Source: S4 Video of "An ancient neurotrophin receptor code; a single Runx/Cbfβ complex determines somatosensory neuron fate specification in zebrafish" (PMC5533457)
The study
The authors use zebrafish mutants for the transcription factors Runx1 and Runx3 and their cofactor Cbfβ to test what these genes do in the sensory neurons of the head (trigeminal) and body (Rohon-Beard), including in behaviour.

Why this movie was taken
It is one of a set of tail-deflection tests comparing wild-type and runx1 W84X (truncation) mutant larvae given vehicle, the irritant allyl isothiocyanate (AITC), or touch. This one shows a runx1 W84X mutant given AITC. The larva is embedded in 1.5% agarose, with the agarose cut away around the tail so that it can move freely. A 50 ms puff of 150 µM AITC in 1% DMSO is directed at the tail; phenol red in the solution makes it visible as pink. There is no fluorescent marker. Age is 3 days in the methods and figure legend, but 5 days in the main text. Single view, filmed with a video camcorder at 60 frames per second; playback timing and scale are not given. The file opens on a plain green frame.

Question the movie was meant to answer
Does the tail move when the solution reaches it, and if so, when and how?

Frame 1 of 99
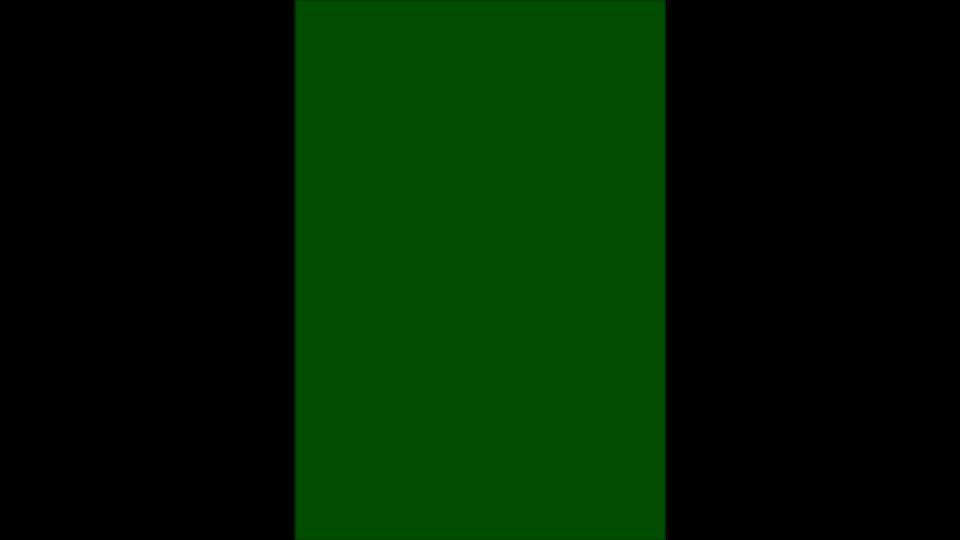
The system is the escape circuit of a zebrafish larva's tail, which runs from skin to spinal cord to muscle. Rohon-Beard neurons in the dorsal spinal cord send free endings into the trunk and tail skin, and their central axons excite spinal interneurons and, through ascending paths, hindbrain escape neurons. Motor neurons then contract the trunk muscle on one side, bending the tail, usually away from the stimulus. In other zebrafish work, AITC opens Trpa1b, a cation channel carried by a subset of these neurons, by modifying its cysteines; touch uses different transduction channels, including Piezo2b.

This larva carries runx1 W84X, which probably truncates the protein within its DNA-binding Runt domain. In mice, Runx1 controls nociceptor identity and the expression of several TRP channels, so the test asks whether irritant detection still drives movement without it. The puff also pushes on the skin, so a bend at the moment of impact could be a touch response rather than a chemical one; the vehicle and touch tests help separate these. A still tail would not by itself locate the fault in sensory neurons, circuit or muscle.

The opening frame is blank and shows no larva, so the tail's resting posture and the circuit's state are not yet known.

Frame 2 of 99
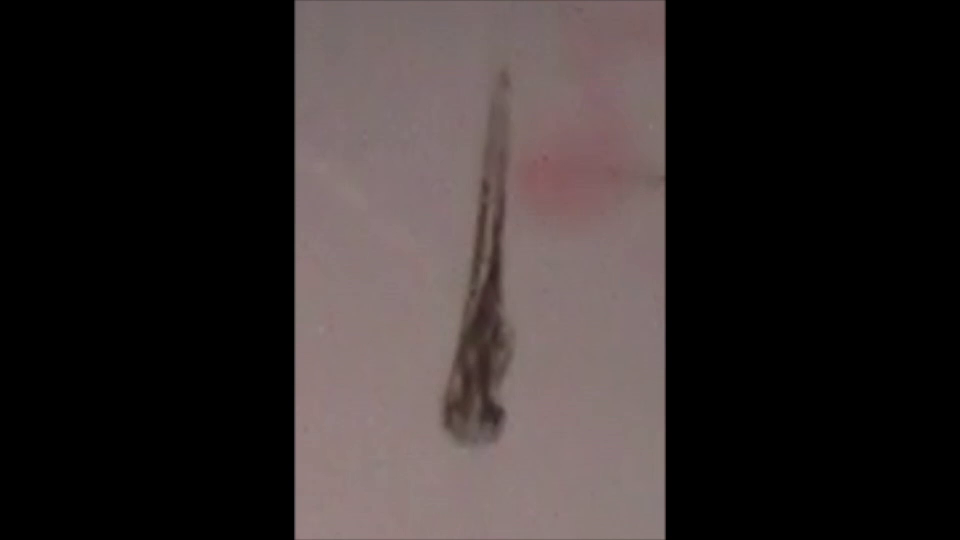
The escape circuit is at rest, or at least not driving a visible bend: the mutant's tail lies nearly straight in line with the trunk, so neither side's muscle is holding a strong contraction. The head and eyes are at the embedded end, dark pigment runs along the trunk, and the paler tail points away, free to move.

AITC solution, marked by phenol red, already forms a cloud beside the tail, its visible edge just short of the skin. It may be solution leaking from the pipette or a puff already on its way; one frame cannot tell. The companion movie of a wild-type larva given AITC also starts with dye beside and over a resting tail, which makes leakage likely here. Rohon-Beard endings on that flank may therefore be meeting dilute irritant at the margin of the dye, and fainter dye farther toward the tail tip's side suggests some has spread, so weak early exposure of Trpa1b cannot be excluded. With the cloud still at the skin's edge, a straight tail does not yet mean a failed response. The side facing the cloud should be stimulated first, so a normal escape bend would probably swing the tail away from it.

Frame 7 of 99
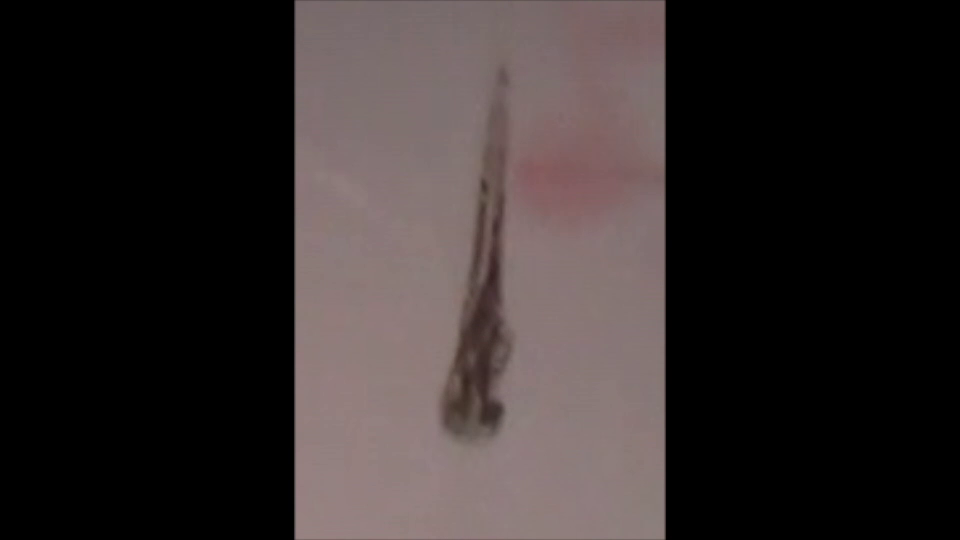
The escape circuit stays quiet. The mutant's tail holds the same nearly straight line from trunk to tip, so motor neurons on neither side drive a visible bend or twitch.

This stillness says little yet about runx1, because the phenol red edge still stops just short of the flank. The cloud keeps its place and size instead of being driven onto the skin, so it is probably dye leaking from the pipette before the 50 ms puff, though a puff that has already spent its force would look similar.

The Rohon-Beard endings there have probably received neither a strong push nor a full dose of AITC. Dilute irritant beyond the visible dye could be reaching Trpa1b-bearing endings, but any resulting input has not brought the circuit to the point of visible movement. This interval serves best as a resting baseline for judging later movement.

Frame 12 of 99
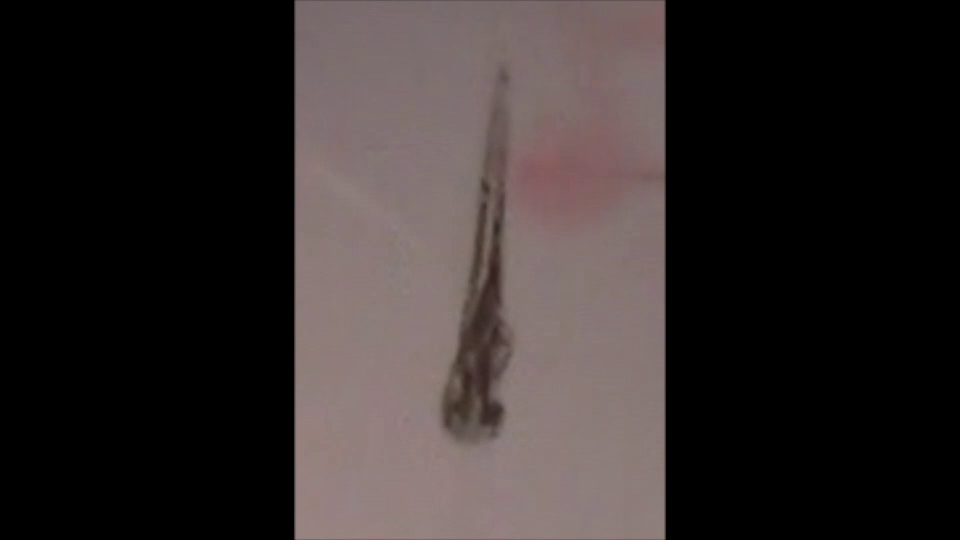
The escape circuit remains quiet, and the mutant's tail does not visibly bend or twitch from frame 7 to frame 12. The phenol red edge still lies just short of the flank, so the Rohon-Beard endings have no clear new exposure to AITC and no sign of a jet pushing on the skin. The stillness therefore remains a baseline and does not yet test the runx1 mutation.

The baseline does show that no spontaneous swimming or coiling is under way that could later be mistaken for a response. In other zebrafish work, early spontaneous coiling has largely faded by this age, and larvae often rest between brief bouts of movement. If these frames keep the 60 per second camera rate, the interval lasts less than a tenth of a second, too short to rule out a slow build-up of Trpa1b-driven input from dilute irritant beyond the visible dye.

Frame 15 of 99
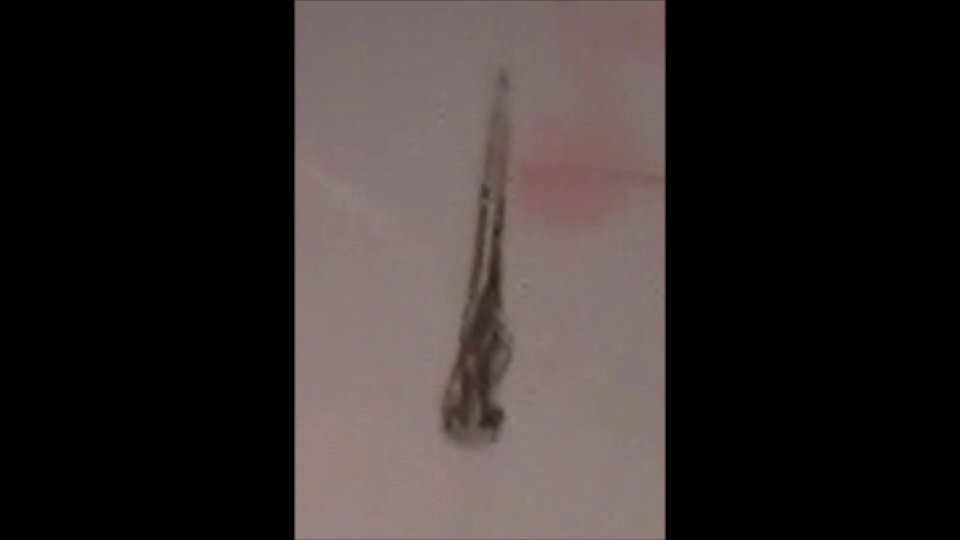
The mutant's escape circuit stays at rest. The tail keeps its nearly straight line from trunk to tip through frame 15, with no bend to either side, so motor neurons are not driving a visible contraction on either flank.

The phenol red cloud still ends just short of the skin and shows no clear advance, so there is still no evidence that the puff has reached the Rohon-Beard endings. The baseline is now slightly longer, but the runx1 mutation remains untested. A brief, one-sided contraction would be expected to show as a curve developing along the tail, and none appears. Weak firing in sensory neurons or spinal interneurons that stays below the level needed for movement would be invisible here, so stillness shows only that the motor output is quiet, not that the sensory neurons are silent.

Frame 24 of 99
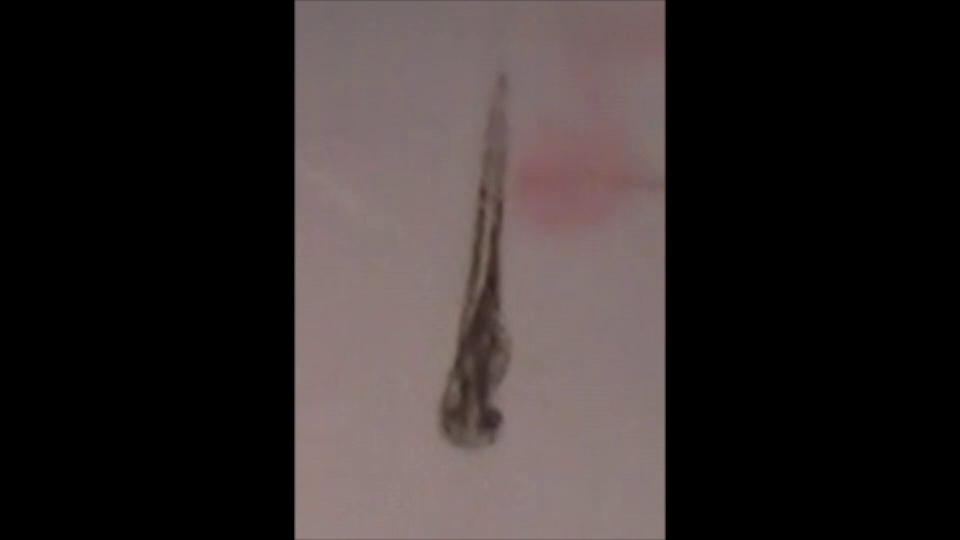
The mutant's tail motor output stays silent: the tail keeps its straight resting line from frame 15 to frame 24, and no curve comes and goes between them. The phenol red cloud still stops just short of the flank, without an advance clear enough to show new AITC reaching the Rohon-Beard endings.

The longer quiet period bears differently on the two possible triggers. In other zebrafish work, touch-evoked escapes begin within tens of milliseconds. If these frames keep the camera rate, the tail has now been still for more than a third of a second since frame 2, so a fast touch response to some unseen push during this time is unlikely. A chemical response could be slower, because AITC must diffuse to the endings in the skin and modify Trpa1b before enough input builds up. The stillness therefore cannot yet be attributed to loss of Runx1.

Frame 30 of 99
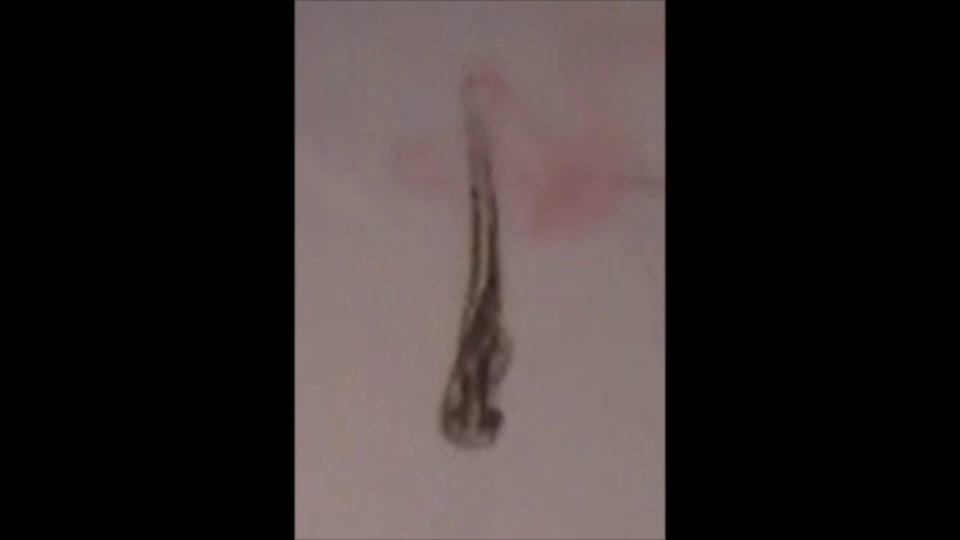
The puff has now reached the mutant's tail, and the first movement is probably passive. After holding still through frame 26, the tail starts to shift at frame 27. By frame 28 it leans away from the pipette, just as phenol red appears on the far side of the tail and near its tip. It then eases partway back toward its resting line by frame 30.

This is a shallow, one-way bend that arises with the flow and relaxes without a swing to the other side, which fits a compliant tail pushed by the jet and springing back. In other zebrafish work, escapes usually bend the tail much further and continue into alternating beats. A weak touch-evoked contraction could still be hidden in the push.

Rohon-Beard endings have now had both a mechanical stimulus and AITC around the skin, so the test of runx1 begins here. No clear active response has followed yet, but Trpa1b-driven input may need longer. The dye's arrival supports the earlier reading that the first cloud was pre-puff leakage.

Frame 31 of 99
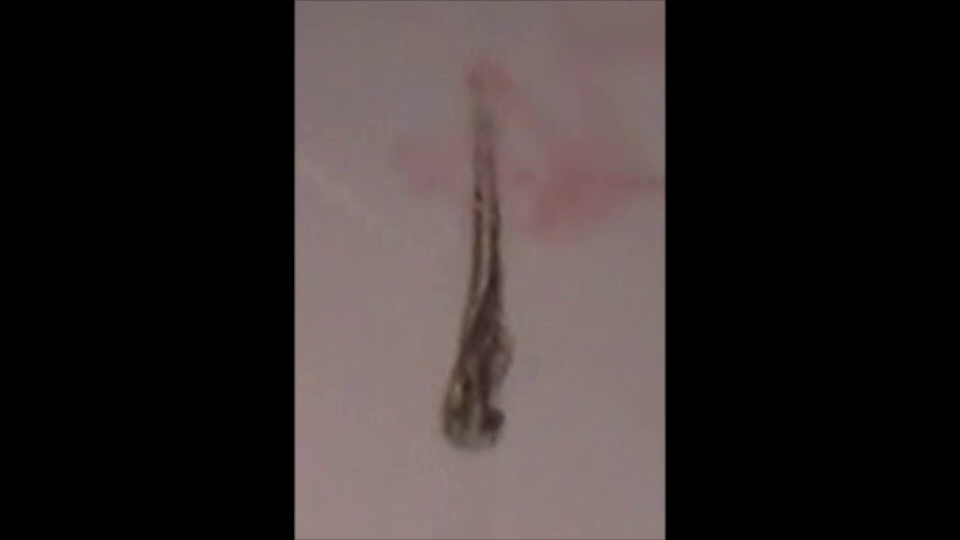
The mutant's tail keeps recoiling toward its resting posture, and the motor circuit still shows no clear escape. The distal tail swings back toward the pipette side and is now almost in line with the trunk, while the pigmented trunk shifts much less. Bending that is greatest toward the thin tip and fades without an obvious overshoot fits elastic recoil, probably from the notochord and surrounding tissue once the jet's push has passed. A weak contraction of muscle on the pipette side could also pull the tail back, and this single step cannot exclude it.

Phenol red persists on both sides of the tail and around its tip, so Rohon-Beard endings there probably remain exposed to AITC after the mechanical push has eased. If frames follow the camera rate, only about 50 ms have passed since the lean at frame 28, still early for Trpa1b-driven input to reach the motor neurons.

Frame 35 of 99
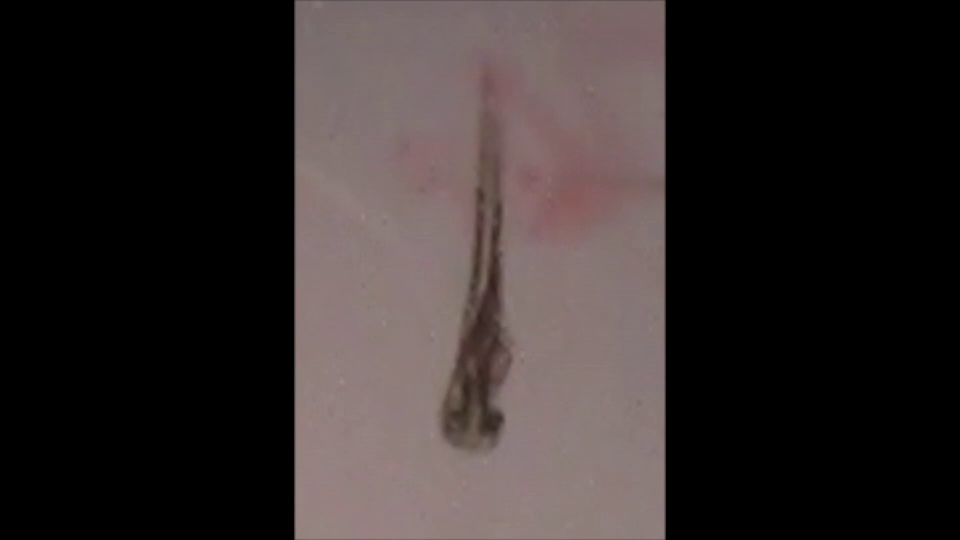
The mutant's tail keeps recoiling and the escape circuit still drives no clear movement. The distal tail eases farther toward the pipette side, and by frame 35 about four fifths of the lean has been recovered, while the trunk stays put. A slowing return without overshoot or a beat to the other side strengthens the reading of passive recoil, damped by the surrounding water, over a muscle contraction. In the companion movie of a wild-type larva given AITC, the tail also leans with the jet, about twice as far, and eases partway back before any escape, so such a lean probably reflects the push rather than a motor command.

If frames follow the camera rate, nearly 120 ms have passed since the lean at frame 28. That is long enough for a typical touch-evoked escape to have begun, so the jet's push probably did not bring the circuit to threshold; weak sensory firing would not show.

Phenol red remains on both flanks and at the tip, so Rohon-Beard endings there are probably still bathed in AITC. A slower Trpa1b-driven response is not yet ruled out.

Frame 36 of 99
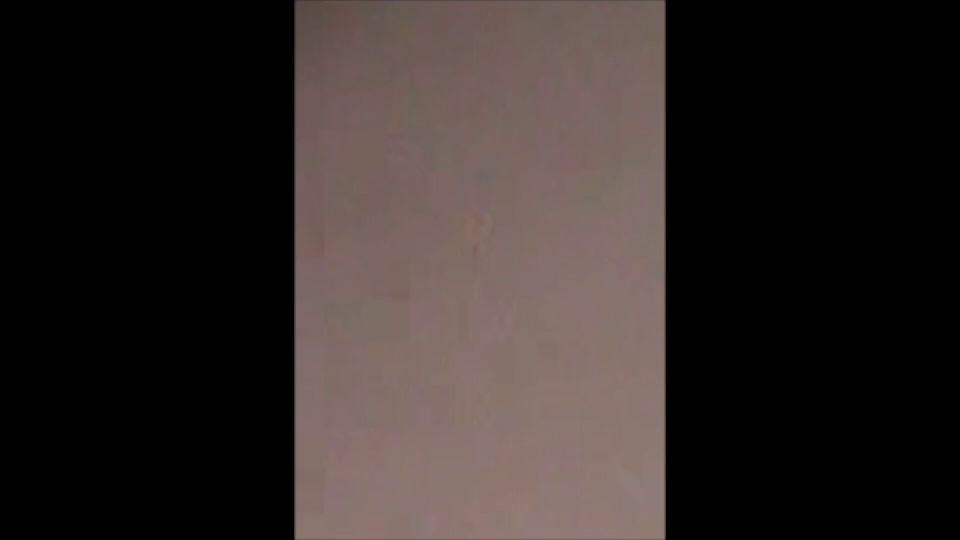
The circuit's state cannot be read here, because the larva, the phenol red cloud and the pipette all disappear together between frame 35 and frame 36. An escape could not do this: the head is held in agarose, and even a violent tail beat would stir the dye rather than remove it in one step. The blank, blocky field is therefore probably a recording or compression fault, not a response to AITC.

The continuous record after the puff so far ends with the mutant's tail most of the way back from its lean and no clear active bend, nearly 120 ms after it if the camera rate holds. That covers a typical touch-evoked escape but not an irritant one: in the companion movie, the wild-type larva given AITC starts its violent bends only about 130 to 150 ms after its tail begins to lean. The picture is therefore lost at about the moment a wild-type-like response would begin. If a larva reappears, its posture and the dye must show whether this is the same trial, a repeat or another animal before latency is counted on.

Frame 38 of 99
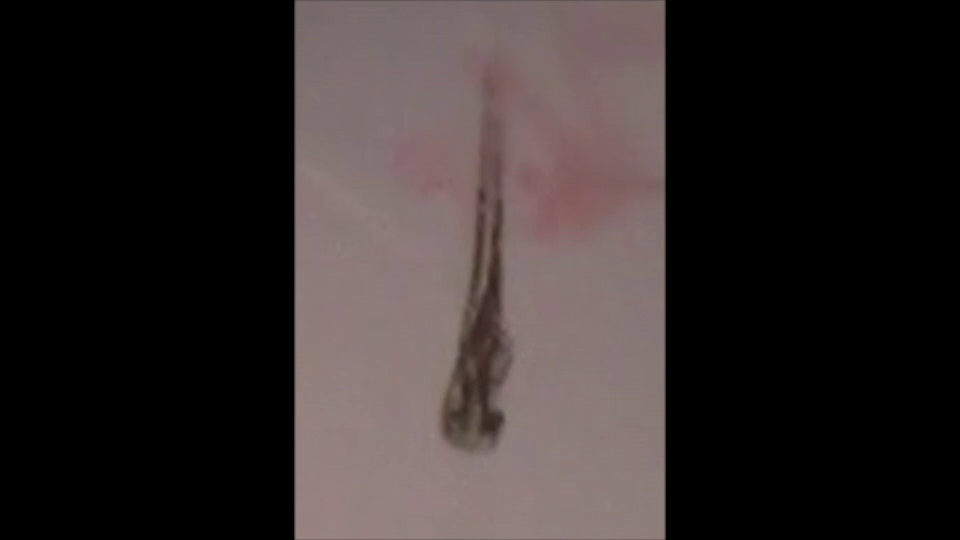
The mutant's circuit has probably produced no escape across the gap. When the larva reappears at frame 38, its tail is a little farther along the same slow return toward rest, with phenol red still on both flanks and around the tip. This continuity points to the same trial, and the blocky frame 37 carries a faint trace of the larva's pigmented trunk along its resting line, so the blank was probably a compression fault rather than a cut to another animal, although a hidden time skip cannot be excluded.

The tail was last seen clearly at frame 35, about 50 ms earlier at the camera rate. One quick flick could fit in that time, but the wild-type larva given AITC in the companion movie beats its tail for nearly 200 ms and scatters the dye, so a bout like that should still be visible here.

If timing is continuous, about 170 ms have passed since the lean at frame 28, slightly longer than the wild type took to begin. Rohon-Beard endings probably remain exposed to AITC, yet no Trpa1b-driven bend has appeared. This begins to suggest a weak or delayed chemical response, but does not show that Runx1 loss is the cause.

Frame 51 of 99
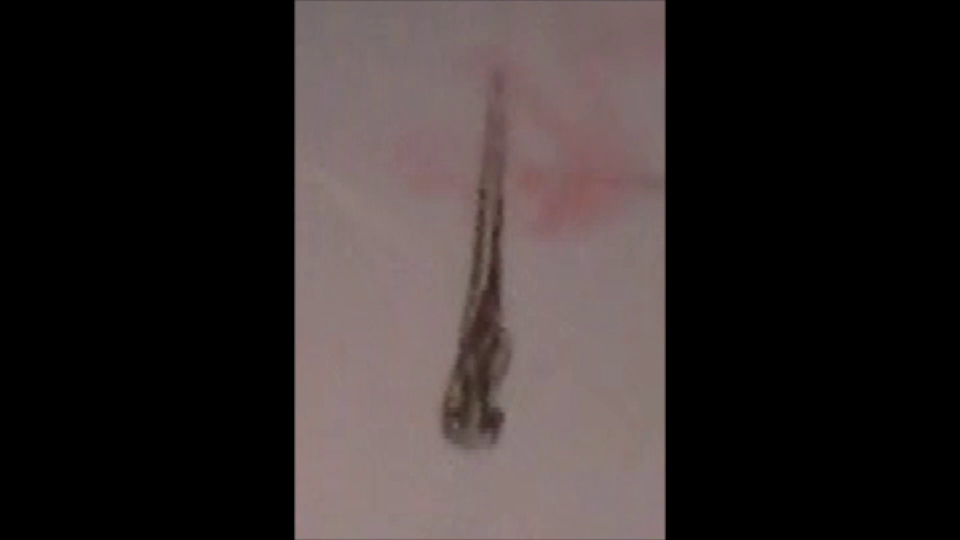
The mutant's escape circuit still produces no visible response, although the skin has now been exposed to AITC for longer. The distal tail only drifts slightly farther toward the pipette side, mostly by about frame 42, while the trunk and head stay put. Such a small, slowing drift is probably the last of the elastic recoil, or residual water flow carrying the thin tip. A very weak contraction on the pipette side is possible, but no fast bend or alternating beat appears.

Phenol red still lies beside both flanks and near the tip, somewhat paler on the far side as it probably disperses. If timing is continuous, about 380 ms have passed since the lean at frame 28, so AITC has had more time to reach Trpa1b-bearing endings. The wild-type larva in the companion movie had begun and finished its bout within about 330 ms of its lean, so this mutant has now missed that whole window. The exposures were not matched, however: the wild-type tail sat in a larger dye cloud and was pushed about twice as far. The stillness strengthens the case for a weak, delayed or absent irritant response, without yet tying it to Runx1 loss.

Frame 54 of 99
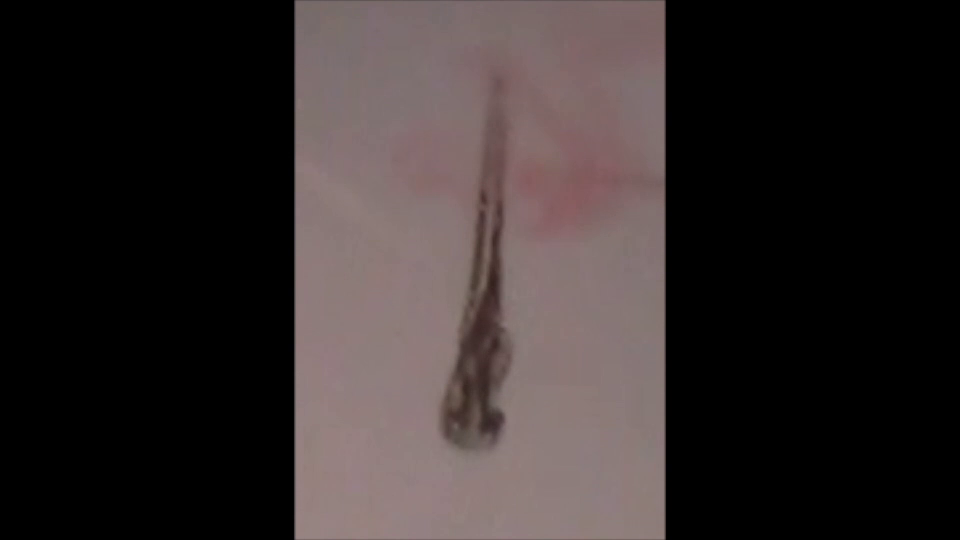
The mutant's escape circuit remains without visible output, and the slow drift of the distal tail has almost stopped. From frame 51 to frame 54 the tip moves no more than a trace, and the trunk and head hold the same line, so the elastic recoil or water flow that was probably carrying the thin tip has nearly run its course, and no muscle contraction bends the tail.

Phenol red still lies beside both flanks and at the tip, so the nearby Rohon-Beard endings probably remain exposed. The dye shows only where the solution went: AITC is a small, uncharged molecule that crosses membranes more readily than phenol red, so it may already be in the skin where no dye shows.

If timing is continuous, about 430 ms have passed since the lean at frame 28. These three frames add only about 50 ms, so they modestly extend the lack of response without separating a failed Trpa1b response from a delayed one.

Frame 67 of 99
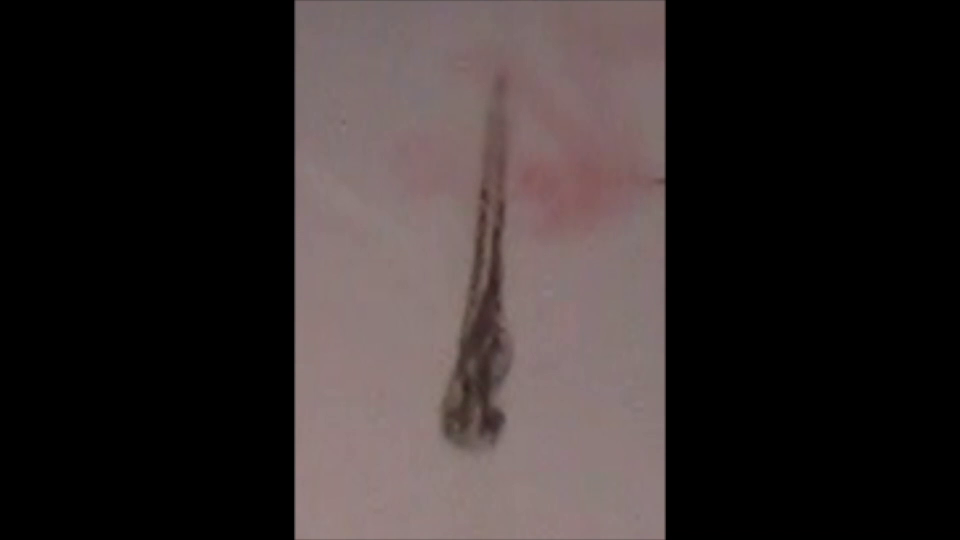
The mutant's motor circuit remains silent: from frame 54 to frame 67 the tail keeps the same nearly straight line, with no bend, twitch or alternating beat, and the trunk and head do not shift.

Phenol red stays in place beside the near flank and at the tip, with a paler patch on the far side, so Rohon-Beard endings probably still have AITC around them. Because AITC modifies TRPA1 cysteines covalently in other systems, continued exposure should let opened channels build up in any endings that carry Trpa1b. That makes continued stillness more informative than the first moments after the puff. Mixing with water probably leaves the skin below the nominal 150 µM, however, so a low dose remains an alternative to lost detection.

If timing is continuous, about 650 ms have passed since the lean at frame 28. A prompt irritant escape now looks absent, but a later one is still possible.

